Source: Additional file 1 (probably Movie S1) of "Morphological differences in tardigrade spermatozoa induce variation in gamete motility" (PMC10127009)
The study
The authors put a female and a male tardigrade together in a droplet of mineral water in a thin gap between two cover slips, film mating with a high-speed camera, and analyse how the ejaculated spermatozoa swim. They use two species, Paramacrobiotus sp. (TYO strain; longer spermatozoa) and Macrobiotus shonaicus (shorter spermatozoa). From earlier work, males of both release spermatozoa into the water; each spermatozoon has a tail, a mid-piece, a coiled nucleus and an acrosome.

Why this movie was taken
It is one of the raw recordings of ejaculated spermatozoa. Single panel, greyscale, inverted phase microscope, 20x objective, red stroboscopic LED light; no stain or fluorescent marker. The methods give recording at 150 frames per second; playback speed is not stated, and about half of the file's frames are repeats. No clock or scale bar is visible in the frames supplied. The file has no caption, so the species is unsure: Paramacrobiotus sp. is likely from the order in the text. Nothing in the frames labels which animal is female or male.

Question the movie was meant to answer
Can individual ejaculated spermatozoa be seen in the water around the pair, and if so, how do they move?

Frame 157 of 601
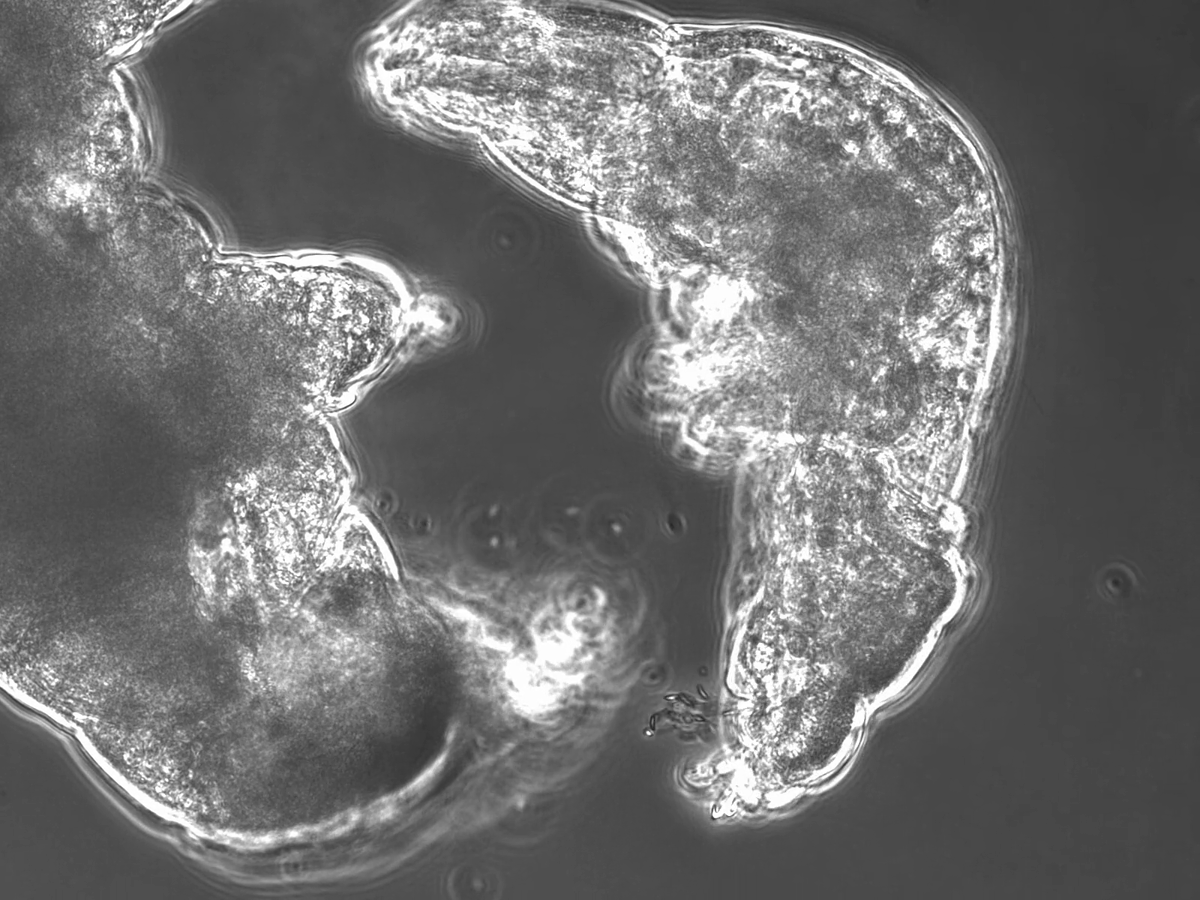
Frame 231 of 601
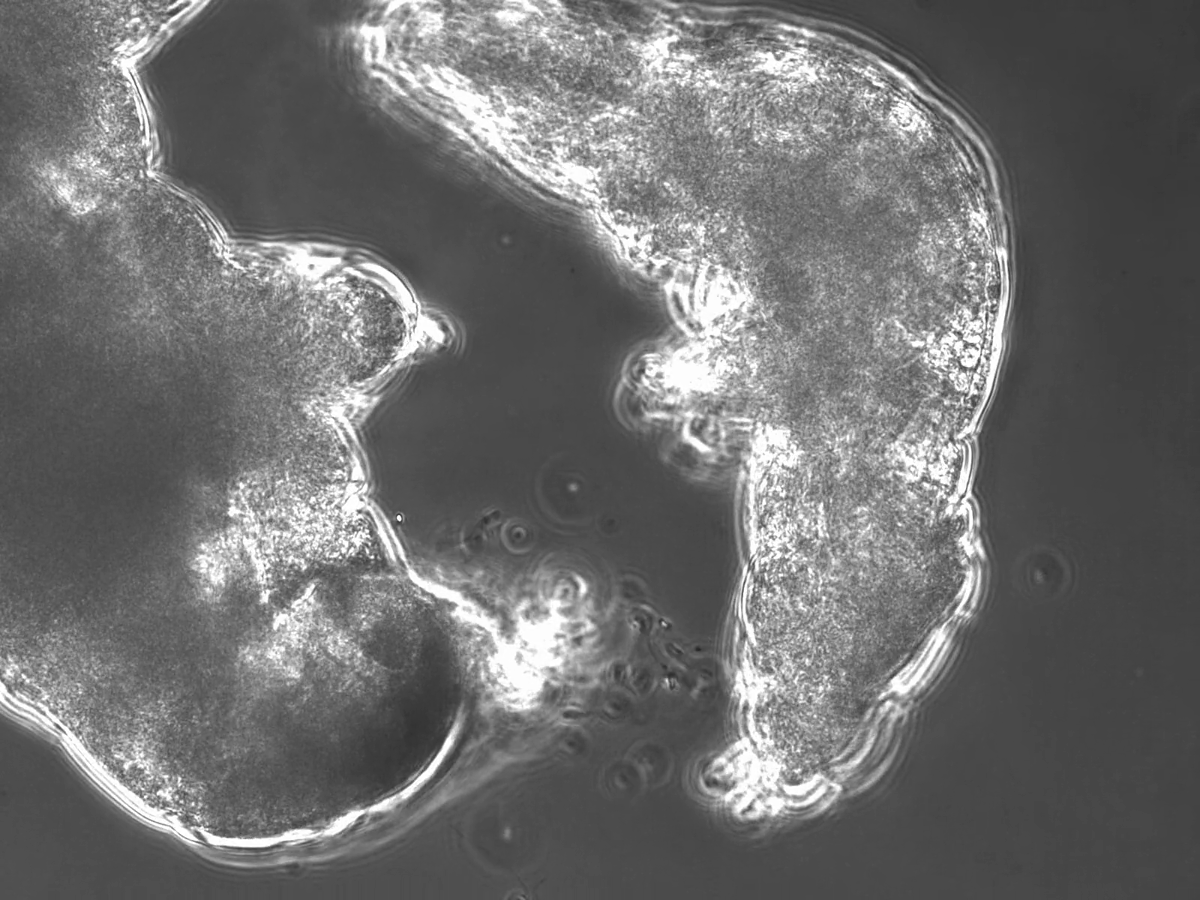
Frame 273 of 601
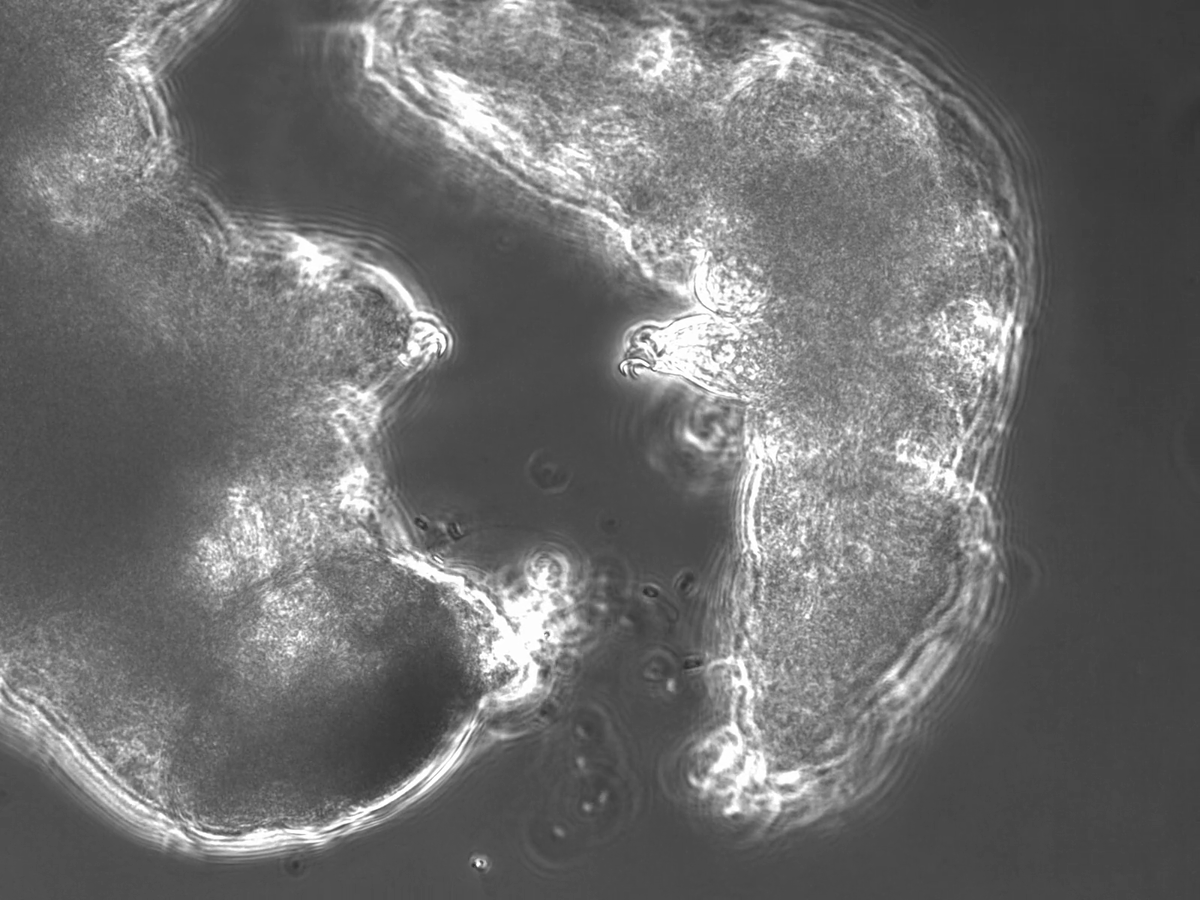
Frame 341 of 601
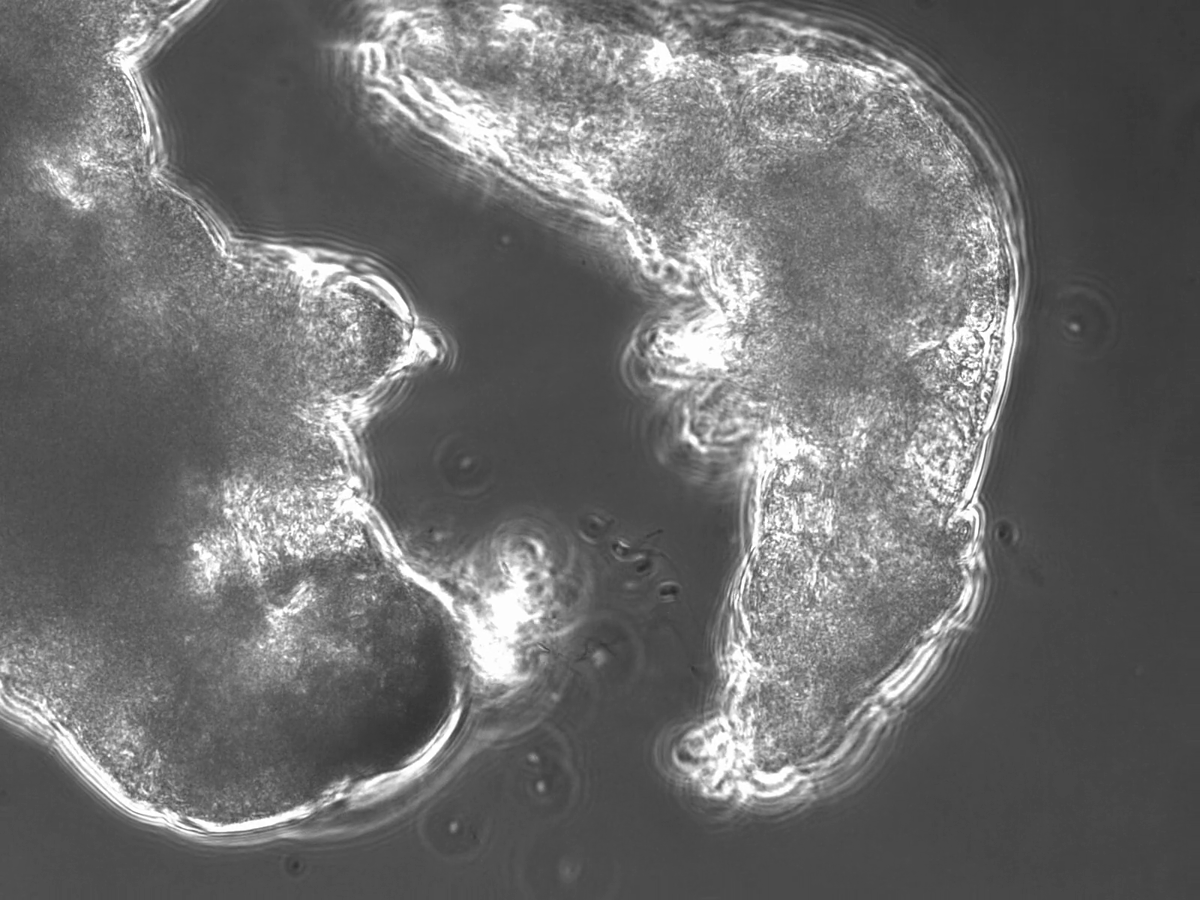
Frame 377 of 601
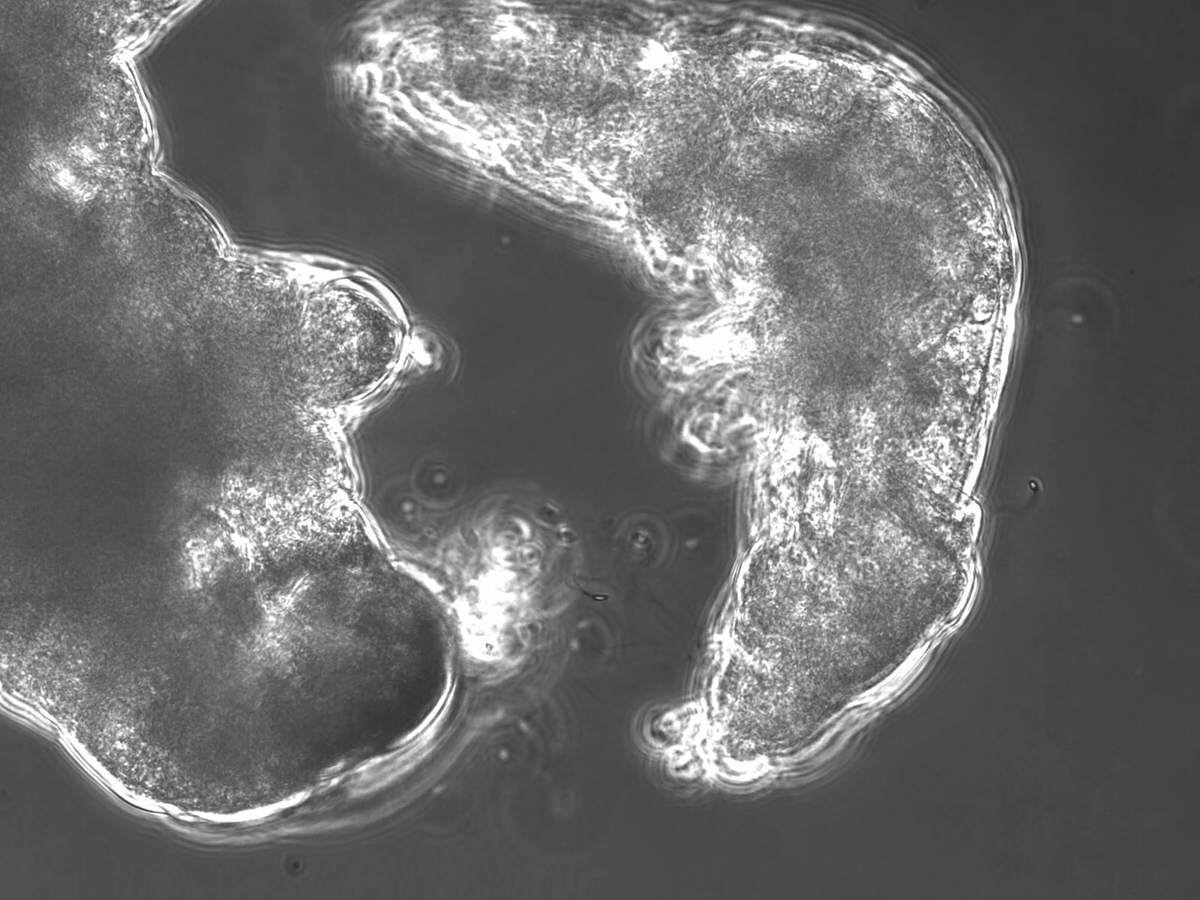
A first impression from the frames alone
Sperm heads gather at one part of the partner's recess, then only filaments show there: a possible candidate for head-first entry. Seen: two or three cells sit at this wall (frames 241-275). At frame 275 one bright head is at the wall and long filaments trail into the channel. At frame 292 mainly thin filaments remain at the same place, and by frame 309 only small specks are left. Known: in eutardigrades the cloaca lies ventrally between the third and fourth leg pairs. Inference: if the two protrusions are those legs, the recess is where her cloaca should be, and heads vanishing before tails could be cells entering an opening. The notes read this as departure or defocus, which is still quite possible because no opening is resolved and focus shifted near frame 231.

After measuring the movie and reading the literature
Sperm gather at female's wall; entry not shown
Three tardigrade sperm gather in the hollow in front of the female's hind leg and their leading ends seem to vanish, but bright moving bodies keep appearing on the outside of the same wall, so the footage gives no good evidence that they went in.

The test that would decide this, following each cell through the bright body edge or in depth, cannot be made from this footage: 0 of 3 cells can be tracked to an end. What follows is narrower.

A male Paramacrobiotus (right) has released sperm beside a female (left); Fig. 1A of the paper is the same scene with sexes marked. The gathering is real: 3 bodies reach or approach the wall in frames 241-285 with beating filaments behind them. The hollow lies just in front of the bright hind leg, where the cloaca should be; that is inference, as no opening is resolved.

The disappearance does not hold up as stated. The wall is a bright phase edge, a tenth of the wall box being saturated at frame 291. With the full grey range displayed, bright bodies are visible on the outer side of the wall in several frames from 289 to 327; the 'speck' of 309 is one. A spot detector, run the same way on six other stretches of the female's outline, found spots in 19 of 20 later frames at the recess against 6 of 120 elsewhere, or 10 of 20 against 2 of 120 at a stricter level, and 7 of 7 frames where cells are plainly visible. Focus was steady from 241, and bodies blink between dark and white as they tilt even in open water. So at least one body was still outside. Masking as the cause of the apparent loss is inferred.

Evidence on the other side: only one or two bodies are seen at once afterwards, and the dark filament signal and its reach into the water decline through 319. That measure mixes in dark mid-pieces and passing defocused cells, but entry, or departure in depth, would look the same. A cruder peak measure failed to separate one moving control wall, and some hand-linked speeds are faster than any the paper plots, so links may join different cells.

'Head-first' is a misnomer: the mid-piece leads and the nucleus and acrosome trail with the tail.

The paper says that most sperm reach the cloaca in seconds yet remain around it 15 minutes later, and shows this by SEM. These frames probably show the start of that gathering. The one other relevant paper opened mentions targeted movement to the cloaca and tail loss on entry. The other two movies cannot test entry. Entry of one or two cells stays possible, about 8%.

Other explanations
1. Mid-piece-first entry of one or two of the three cells, about 8%. For: location fits the cloaca; fewer bodies later; dark filament signal and reach decline. Against: no opening seen; at least one body remains outside; the paper finds sperm outside at 15 min.
2. Cells leave in depth and others replace them, about 12%. For: defocused blobs near (440,545) in frames 305-345; also explains the filament decline. Against: nothing decisive; cannot be separated without depth imaging.
3. Whole-image focus shift, under 1% as cause in 275-309: sharpness is flat there.
4. Filaments are cuticle folds, under 1%: they change shape between frames and join mobile bodies; one long nearly still line at y about 530-540 is less certain.

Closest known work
Nearest: PMC10127009 (opened; the source): same recording; gathering at the cloaca and waiting outside are stated and shown by SEM. What is left is only a live, three-cell glimpse of that gathering's start. PMC9201749 (passages opened): cites some evidence of targeted sperm movement to the cloaca, tail loss after entry, and storage for weeks in Macrobiotus polonicus; no live entry in passages read. The primary works it cites (Sugiura et al. 2019; Sugiura & Matsumoto 2021) were not found in the search and not opened. PMC8225031 (not opened; abstract): pusher swimmers tend to follow walls, in mammals.

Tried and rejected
Global focus shift as cause. Speck inside the outline at (439,604), frames 285-293, as an entered sperm: stationary within about 1 px and similar specks occur elsewhere. Raw residual peak as proof: one control as high when the animal moves; replaced by the registered detector. Continuous tracking through the bright edge: not achieved; links hand-chosen. Clean filament length: not achieved, because dark mid-pieces and passing defocused cells contaminate it. Additional file 2 as a control: recess not resolved.

